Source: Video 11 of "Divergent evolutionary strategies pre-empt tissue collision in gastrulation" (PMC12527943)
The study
The authors compare early development across fly species and use genetic, optogenetic and live-imaging methods in Drosophila melanogaster to ask how mechanical stress between neighbouring tissues is handled in the early embryo.

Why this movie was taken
Inscuteable (Insc) is a mitotic spindle anchoring protein. The authors overexpressed it throughout the head of D. melanogaster embryos and filmed the head epithelium, including mitotic domains MD1 and MD5 (groups of head cells that divide semi-synchronously; not outlined in the movie). Left panel: control. Right panel: InscOE (Insc overexpression). Both are lateral surface projections of the head region of living embryos. Green: 3xmScarlet-CaaX, cell membranes. Magenta: Sqh-eGFP, non-muscle Myosin-II, which also marks cytokinetic rings. The printed clock is min:sec relative to gastrulation onset, from -04:30 to 54:00; 79 frames, so about 45 s apart. Scale bars 30 µm.

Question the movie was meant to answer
Does overexpressing Insc affect the orientation of cell divisions in the head epithelium, compared with control?

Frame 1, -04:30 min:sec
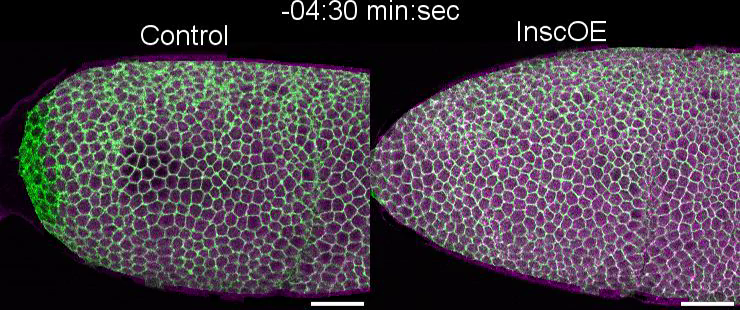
The head epithelium is at the end of cellularization: a single sheet of columnar cells wraps the yolk, all probably paused in G2 of cycle 14. In *Drosophila*, localized transcription of *string* (Cdc25) then releases groups of cells, the mitotic domains, on a fixed schedule. Each cell rounds up at the apical surface, and a Myosin-II ring cleaves it. In MD1 and MD5 the spindle normally lies in the plane of the sheet, so both daughters stay at the surface and the dividing domain spreads, pushing on its neighbours.

Inscuteable normally works in neuroblasts and MD9, where it links apical Bazooka/Par-3 to Pins and Mud, which pull the spindle upright. Extra Insc should therefore turn head divisions out of plane, sending one daughter inward and limiting surface expansion.

For now both embryos are in interphase. CaaX outlines closely packed polygonal cells, Sqh lies along their borders with a diffuse interior signal, and I see no rounded cells or cytokinetic rings. A faint dorsoventral line crosses each flank near the head–trunk boundary, perhaps the incipient cephalic furrow, though an image seam could look similar. The control's membrane-bright anterior tip is probably partly an effect of projecting a steeply curved surface. Insc has no obvious effect on packing before mitosis.

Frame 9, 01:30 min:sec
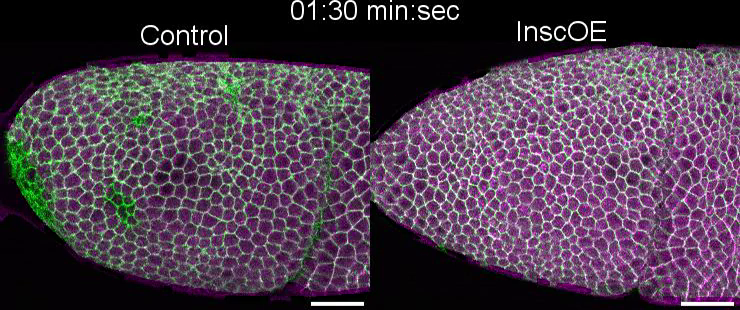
Both embryos have now entered gastrulation with their heads still undivided: I see no rounded cells or cytokinetic rings, so the effect of Insc on spindle orientation is still untested.

The change is at the head–trunk boundary, where the dorsoventral line persists and, in the control, sharpens into a curved, CaaX-bright band. This favours a cephalic furrow over an image seam. In other work, Eve and Buttonhead specify its initiator cells, which shorten and draw their neighbours inward, helped by lateral Myosin-II; that shortening is hidden here. The InscOE embryo has a fainter line, but with a notch at its ventral edge. Ventral cells just behind it look stretched, probably pulled by the invaginating mesoderm, which is out of view.

Head cells in the control gain cleaner shared borders, consistent with apical flattening after cellularization. Its new CaaX-rich, Sqh-poor patches contain no mitotic figures and may reflect the depth sampled by the projection.

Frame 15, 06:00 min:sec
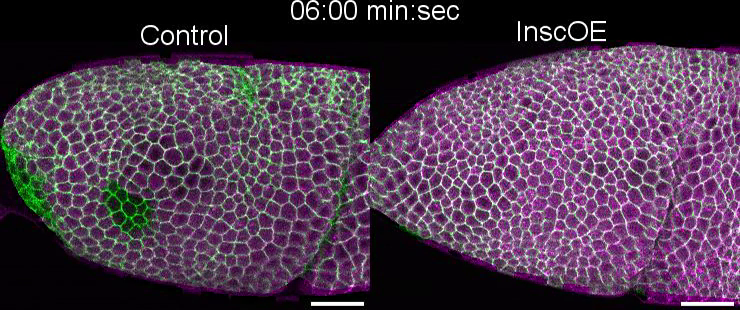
The heads seem to be leaving quiet interphase while the cephalic furrow deepens. In each embryo, apices widen in two places: a mid-lateral to anterior group and a group just ahead of the furrow. The posterior group is the clearer one so far, with median apical area rising from about 54 to 65 µm² in the control and from 40 to 47 µm² in InscOE since 01:30. This could be early mitotic swelling after local *string* activation, although apical relaxation or stretch would look similar. The Sqh-poor interiors of the control's mid-lateral cells do not help decide, because they were already dark before gastrulation. With no fully rounded cells or Sqh rings visible, spindle orientation is still untested.

InscOE now has a narrow cleft along the ventrolateral boundary, so both embryos are probably folding, and extra Insc has not prevented initiation. The control furrow shifts posteriorly, most clearly dorsally, so the head surface lengthens without visible division. Flattening, or tissue flow bringing cells into view, could explain this.

The control's ventrolateral CaaX-rich, Sqh-poor patch persists and grows to include larger cells. That weakens a fleeting projection effect, but a lasting difference in sampled depth remains possible.

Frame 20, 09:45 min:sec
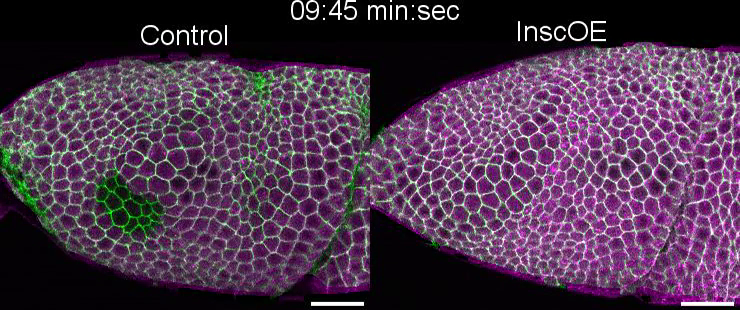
The head epithelium is sorting into two patches of apically expanding cells in each embryo, probably mitotic domains swelling as they enter mitosis. One is anterior to mid-lateral and the other lies just ahead of the furrow, the positions reported for MD1 and MD5 [PMC9262390], so those identities are likely although the movie does not outline them. In InscOE, cells of both patches widen and stay poorer in diffuse Sqh than the intervening band, where cells remain small. That contrast is mostly a pre-existing difference, since interior Sqh falls only slightly in the anterior patch and not in the posterior one.

Control cells in the mid-lateral patch also enlarge, and smaller, elongated cells curve around it, as expected if expansion compresses neighbours; active constriction there could look similar. The CaaX-rich patch recruits adjoining cells, perhaps joining this swelling, though sampled depth still confounds it.

InscOE's boundary cleft becomes more continuous dorsally. I see no clear Sqh rings or new daughter pairs, so Insc has not visibly blocked this expansion, and division orientation remains untested.

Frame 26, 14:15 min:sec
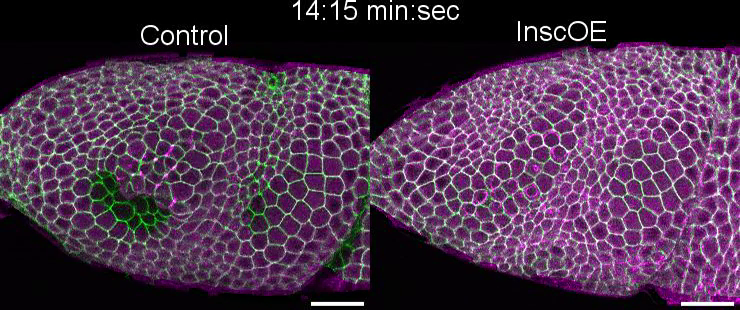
The first head domain has reached cytokinesis in both embryos, and spindle orientation can now be read from the Myosin-II rings. In the control's mid-lateral patch, the first Sqh bar crosses a large cell at 10:30, and bars become more numerous across rounded cells from 11:15. A bar is a contractile ring seen edge-on, so these spindles probably lie in the plane of the sheet, with both daughters staying at the surface.

In InscOE's anterior patch, Sqh gathers at a cell edge at 12:00 and forms a clear circle inside a cell outline at 12:45. A ring seen face-on implies a spindle upright to the surface, as expected if extra Insc recruits Pins and Mud apically. Static cortical Myosin could also look circular, but one circle narrows from wide at 12:45 to a small ring by 14:15 within the same cell, which fits a closing contractile ring. Other circles are still wide, so the loss of daughters from the surface is not yet tested.

The patch just ahead of the furrow shows no clear rings in either embryo, consistent with a later domain, perhaps MD5. Its cells have nonetheless reached a median apical area near 80 µm² in both by 13:30, at least twice their starting size. Extra Insc therefore spares mitotic swelling, while neighbouring cells remain small and crowded.

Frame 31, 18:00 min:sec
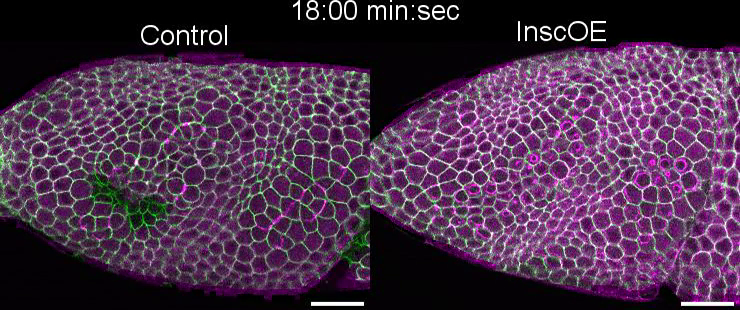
Cytokinesis reaches the patch just ahead of the furrow, and extra Insc appears to turn many of these divisions upright. In InscOE, Sqh first gathers around the edge of a few cells at 15:45, then draws inward as concentric circles, reaching small rings or dots by 18:00. Progressive closure within a cell outline, now in several neighbouring cells, fits a contractile ring seen face-on and argues against static cortical Myosin. One daughter probably lies beneath the other, because no daughter pair replaces these cells at the surface, although depth is not shown directly.

The matching control patch forms Sqh bars across its wide cells from about 16:30, so those spindles lie in the plane. Several bars run roughly parallel across neighbouring cells, in keeping with the shared planar division axis reported for MD5 [PMC9262390]. InscOE's rings start no later here, and neighbouring cells join in turn, so Insc probably redirects the spindle without blocking mitotic entry or ring constriction. Its anterior patch also gains small rings, with a few ambiguous dorsal figures.

The control's CaaX-rich patch narrows steadily as nearby cells divide, leaving crowded, radiating membranes; a change in sampled depth or shallow folding could explain this.

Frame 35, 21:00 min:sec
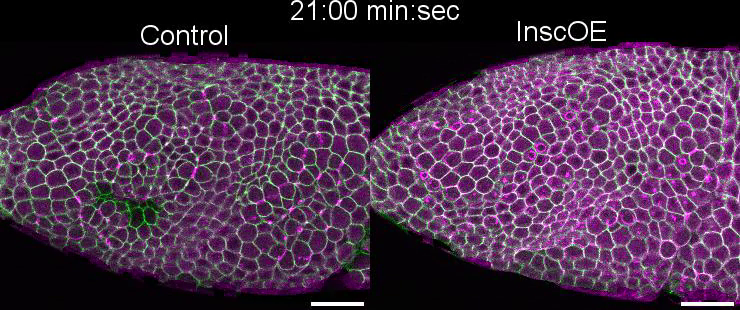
The two embryos now complete cytokinesis in different planes. In the control patch ahead of the furrow, Sqh bars shorten to foci between rounded neighbours, probably midbodies joining side-by-side daughters. Wide cells there give way to smaller, paired outlines, so both daughters share the surface.

In InscOE, individual rings can be followed to closure: one near the cell edge at 18:00 narrows to a dot by 20:15, and another nearby goes from wide at 19:30 to small by 21:00. Closure in about two minutes supports upright spindles with working contractile rings. The dots then sit inside single, undivided outlines rather than on a new border between daughters, so the second daughter is presumably below. These apices shrink anyway, with the median ahead of the furrow falling from about 80 to 50 µm², as it does in the control. A few one-sided Sqh arcs, and a bar-like figure beside the furrow at 21:00, may be tilted or in-plane divisions, so reorientation may be incomplete.

Divisions spread in both heads: InscOE adds rings farther anterior and dorsal, while cells swell ventrally near the furrow. The control's CaaX-rich patch continues to shrink, to a few polygonal cells.

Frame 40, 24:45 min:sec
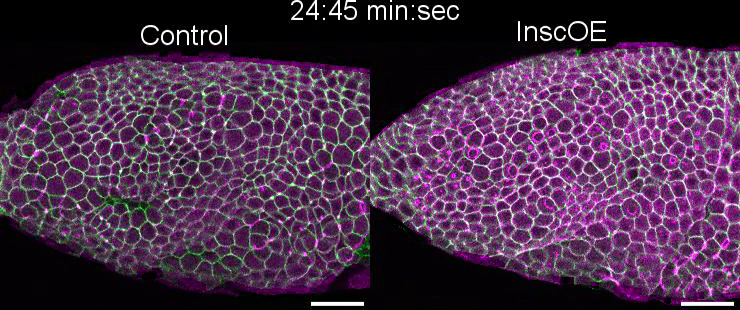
Division now passes to later groups of head cells, and the difference in plane persists. In InscOE, far-anterior cells run through cytokinesis almost together: wide Sqh rings at 22:30–23:15 shrink to dots by about 24:00, while new rings open mid-laterally and ahead of the furrow. Repeated closure inside single cell outlines, across several regions, suggests that extra Insc turns spindles upright widely, leaving timing and ring constriction intact. One broad mid-ventral ring looks one-sided by 24:45; a tilted spindle or uneven early constriction could explain it. Behind the boundary, two neighbouring ventral cells carry oval rings at 22:30 that condense by 23:15, and bars follow at 24:00, so division plane there is mixed or distorted by the curved surface.

Control daughters settle side by side as smaller cells, with spots where Sqh and CaaX coincide, probably midbodies. Dorsal cells round up, and a Sqh bar appears there at 24:00. A few ventrolateral control cells near the furrow form circular or arc-shaped Sqh at 22:30 that tightens to foci by 24:00. These are real contractile rings rather than static cortical Myosin, so some control spindles are probably tilted, although surface curvature contributes.

The control's CaaX-rich patch narrows to a strip. This could be a closing cleft, so folding remains possible alongside sampled depth.

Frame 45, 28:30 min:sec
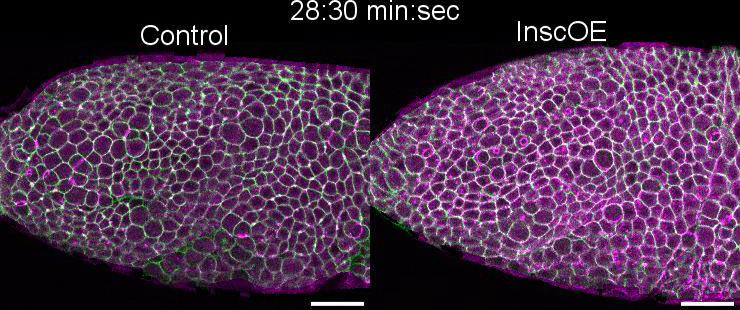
The heads move from synchronous waves to scattered, later divisions, and extra Insc still turns these upright. In InscOE, a large mid-ventral cell rounds up by 25:30, forms a strong Sqh ring inside its outline at 26:15, and closes it to a dot by 27:00–27:45. The broad mid-ventral ring still open at 24:45 narrows to a small ring and then a spot within the same cell, so that division was probably upright too. Fast, complete closure means the contractile machinery works normally. A mid-lateral cell keeps swelling, with cortical Sqh strong by 28:30, probably about to divide.

Control cells continue dividing in plane: Sqh bars cross dorsolateral cells at 27:00, and an anterior cell carries one at 28:30. Exceptions persist, though. One ventrolateral circle condenses to a bright focus at 25:30, and small rings appear at the anterior tip, where surface curvature could make in-plane rings look face-on, or where some cells may naturally divide out of plane.

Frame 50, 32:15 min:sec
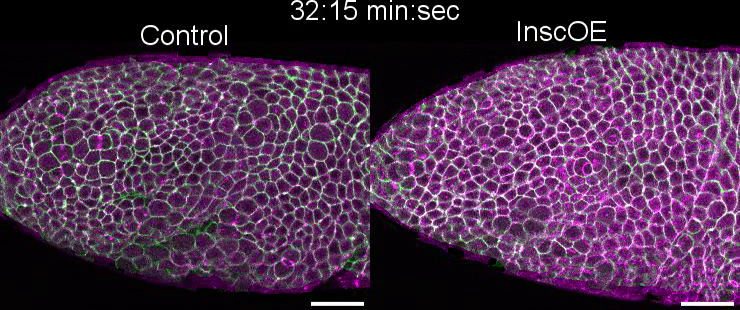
Late-dividing cells extend the contrast, with Insc still turning cleavage upright one cell at a time. In InscOE, the swelling mid-lateral cell did divide: its cortical Sqh detaches into a concentric ring by 30:00, shrinks at 30:45 and is a dot by 31:30. As it finishes, its large neighbour rounds up and forms its own ring, off-centre by 32:15, so this division may be tilted or constricting asymmetrically. A ventral cell near the furrow closes its ring early in the same period. None of these leaves a clear daughter pair at the surface.

Behind the boundary, by contrast, ventral InscOE cells form Sqh bars at 30:00–30:45, consistent with in-plane cleavage.

In the control, two large neighbouring cells dorsolaterally divide in quick succession: one carries a Sqh bar at 29:15, both do at 30:00, and each bar shortens to a focus between side-by-side daughters by about 31:30. Anterior cells also show bars, including one at 32:15, consistent with in-plane spindles.

Several mid-ventral InscOE cells enlarge and lose sharp outlines without clear rings. They could be entering mitosis, or be sampled below the apical surface, so I cannot assign their division plane.

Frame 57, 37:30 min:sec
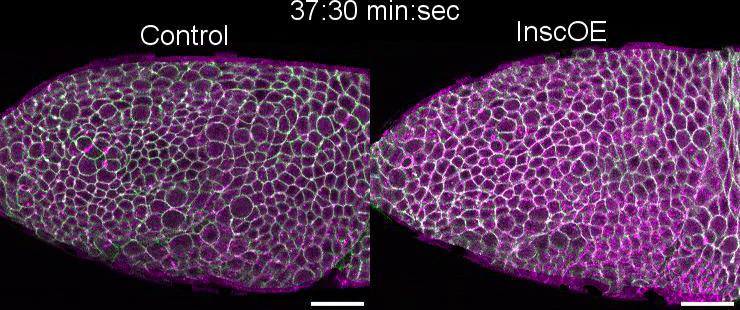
Late-cycling head cells are still entering mitosis one by one, and the plane of cleavage still differs between the embryos. In InscOE, the off-centre ring of 32:15 closes to a dot by 33:00, and a spot remains inside the cell at 34:30. No clear daughter pair appears, so this was probably an upright or slightly tilted division with eccentric constriction. One mid-ventral cell shows a strong circular Sqh ring at 33:00, probably face-on, but its closure is not resolved; its enlarged neighbours remain unassigned.

Just behind the InscOE boundary, ventral cells go on forming Sqh bars, at 34:30 and again by 36:00. The later bar shortens to a junctional focus by 37:30, with a smaller daughter on each side, consistent with in-plane cleavage. If these are trunk cells outside the Insc domain, they offer an internal comparison, though an imperfect one, because oval rings also appeared among cells there at 22:30.

Control anterior cells add Sqh bars at 36:00–37:30, and a dorsal one appears at 36:00, while other cells round up ventrally. The control's ventrolateral CaaX-rich strip largely gives way to ordinary polygonal cells, so it was transient, whether a cleft or sampled depth.

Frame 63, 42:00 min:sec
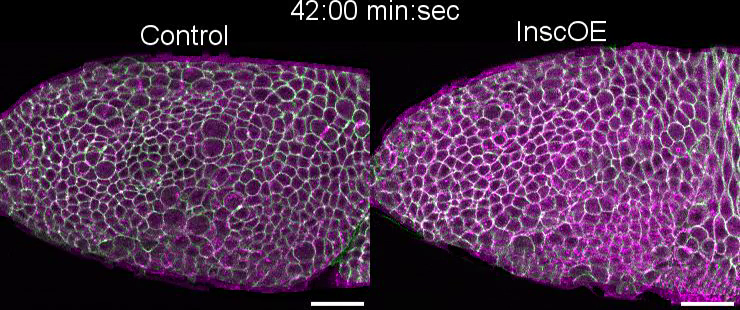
Cells on either side of the head–trunk boundary now divide in different planes within one InscOE embryo. On the head side, one cell beside the boundary forms a Sqh ring by 39:00 that condenses to a spot by 39:45. Its neighbour then rounds up, shows a wide ring at 40:30, a small one at 41:15 and a dot at 42:00, as expected for upright spindles. Just behind the boundary, large ventral cells instead form Sqh bars at 40:30–41:15 and become smaller, adjoining cells by 42:00. The contrast fits a local effect of Insc in the head. It is not a clean internal control, because the movie does not show where Insc is expressed, these cells may follow a different normal division program, and oval rings appeared among cells behind the boundary at 22:30.

Control dorsal cells near the furrow show in-plane Sqh bars by 41:15–42:00. However, a ventrolateral ring at 39:00 condenses by 39:45, and another appears ventrally near the furrow at 40:30, so a minority of control cells there probably divide out of plane or tilted without extra Insc.

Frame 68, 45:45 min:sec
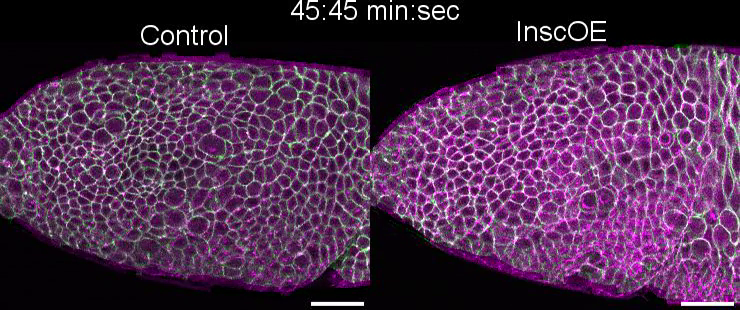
Scattered late divisions continue, and Insc still redirects them without visibly slowing constriction. In InscOE, an anterior-dorsal cell has a wide Sqh ring at 42:00 that narrows inside its outline by 42:45 and is down to a faint dot by 43:30. A more dorsal cell then shows an oval ring, smaller at 44:15, which looks elongated around 45:00. The oval suggests a spindle tilted rather than fully upright, or a steeply curved surface. No clear side-by-side daughters replace either cell. Two neighbouring mid-ventral cells carry circular Sqh in turn, one wide at 45:00 and the other by 45:45, and small cells near the boundary round up with circular Sqh at 45:45. Without closure, the newest of these could be early rings or cortical Myosin.

Control cells still form Sqh bars, dorsally at 42:45–44:15 and beside the large mid-lateral cell, consistent with in-plane cleavage.

InscOE's ventral margin gains a ragged, membrane-edged gap. Local infolding is possible, but so is cells leaving the projected depth, so I cannot attribute it to Insc.

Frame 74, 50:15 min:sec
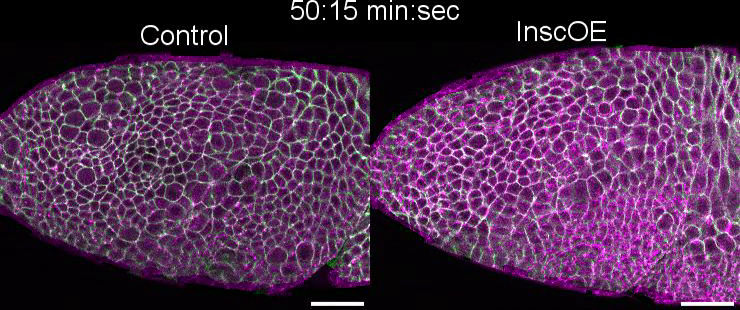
Late divisions near the head–trunk boundary finish, and the plane still changes across it in InscOE. On the head side, the small cells with circular Sqh at 45:45 were truly dividing: their rings narrow in turn to dots by 47:15–48:00. A mid-ventral ring also shrinks inside its cell at 46:30 and is gone by 47:15, consistent with upright cleavage and working constriction. Behind the boundary, Sqh bars cross large ventral cells at 46:30–47:15 and others at 49:30–50:15, with smaller adjoining cells following, so in-plane division persists there. One cell right at the boundary also forms a bar at 46:30; it may lie outside effective Insc levels or be an exception.

The ragged ventral gap was probably not infolding: it holds rounded cells, one with a ring that condenses to a focus by 47:15, and closes by 48:45.

In the control, the large mid-lateral cell cleaves in plane, its Sqh bar shortening to a focus by 48:00. The Sqh-speckled ventral InscOE region looks broader, but CaaX has been fading across both embryos while Sqh holds steady, so this need not mean new apical Myosin.

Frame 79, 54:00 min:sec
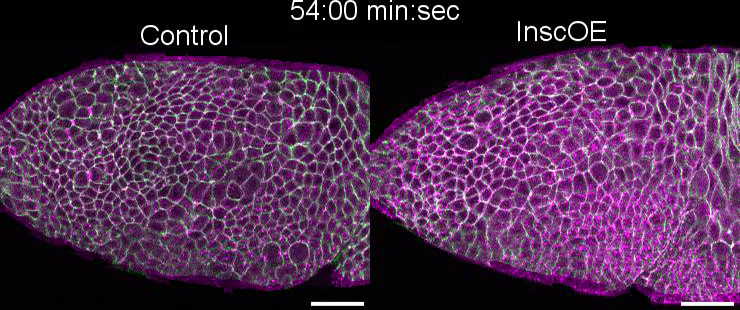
Head divisions dwindle but do not stop, and the difference in plane holds to the end of filming. In the control, anterior-dorsal cells form short Sqh bars from about 51:45, and a large rounded anterior cell is crossed by one by 54:00, so these spindles probably lie in plane. Two round ventral cells near the furrow show no clear ring and remain unassigned. In InscOE, a dorsal cell's ring, wide at 50:15, is small by 51:00 and narrows to a dot at 51:45 without an evident daughter pair, consistent with upright cleavage. Other rounded InscOE cells do not resolve a plane.

InscOE's ventral boundary sharpens into an oblique cleft, and rounded cells beside it leave the surface view, perhaps through folding or a change in sampled depth. Its Sqh-speckled region now resolves into rows of small cells without contracting into a pit, which weakens active apical constriction.

Overall, Insc probably redirects most head divisions without visibly blocking mitosis or ring closure; the lower daughters were never imaged directly.

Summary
The head epithelium starts as an undivided sheet (-04:30). Scheduled *string* expression probably then releases its cells into mitosis in domains. From about 06:00, two patches in each embryo widen apically, one anterior to mid-lateral and one ahead of the furrow, while the head–trunk boundary folds and neighbouring cells stay small and crowded.

Cytokinesis begins at about 10:30 in the control and 12:45 in InscOE. Control cells mostly form Sqh bars, which shorten to foci between side-by-side daughters, so their spindles probably lie in the plane of the sheet. InscOE cells mostly form Sqh circles that shrink to dots within about two minutes, inside single outlines, consistent with upright spindles. Ectopic Insc probably does this by recruiting Pins and Mud apically, as known in neuroblasts.

Divisions spread across both heads through 24:45, then become scattered and dwindle by 54:00. Behind the InscOE boundary, ventral cells divide mostly in plane (24:00–50:15), although two show oval rings at 22:30. Insc therefore appears to redirect division while sparing mitotic swelling and ring constriction.

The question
Yes: Insc overexpression probably turns most readable head divisions from in plane to out of plane. The movie answers this clearly in direction but only partly in extent. The contrast is visible at 14:15, with Sqh bars in the control and circles in InscOE, and at 24:45, with many small rings inside single InscOE outlines. The strongest evidence is ring closure followed over time, at 12:45–21:00 and 26:15–27:45.

Spindles and lower daughters were not imaged, one embryo per condition is shown, and angles were not measured. Some control circles and tilted or bar-like InscOE figures keep the difference from being absolute. The two main patches sit where MD1 and MD5 are described [PMC9262390], but the movie does not outline them, so those names remain likely rather than shown.

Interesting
1. InscOE cells swell before dividing much as control cells do: ahead of the furrow, median apical area reaches about 80 µm² in both by 13:30, then falls to about 50 µm² by 21:00. In the control each mother leaves two such apices, in InscOE apparently one. Upright division may therefore spare the first push on neighbours and remove only the later spreading of daughters. I am fairly confident of the swelling, less of its mechanical effect. Tracking whole domains and measuring neighbour recoil after laser cuts would test this.

2. Some ventrolateral control cells near the furrow form circular Sqh that closes to foci (22:30–25:30, 39:00–40:30). They may naturally divide upright or tilted, though surface curvature could mislead. Confidence is low to moderate. Volumetric spindle imaging with staining for endogenous Insc would test it.

3. Late in InscOE, a ventral region looks Sqh-speckled and crowded with small cells (42:00–54:00), less evident in the control. Reduced spreading or altered furrow mechanics could contribute. However, fading of CaaX across both embryos makes Sqh stand out more everywhere, and sampled depth matters too, so confidence is low. Cross-sections in several embryos, and blocking mitosis with *string* mutants, would help separate these.

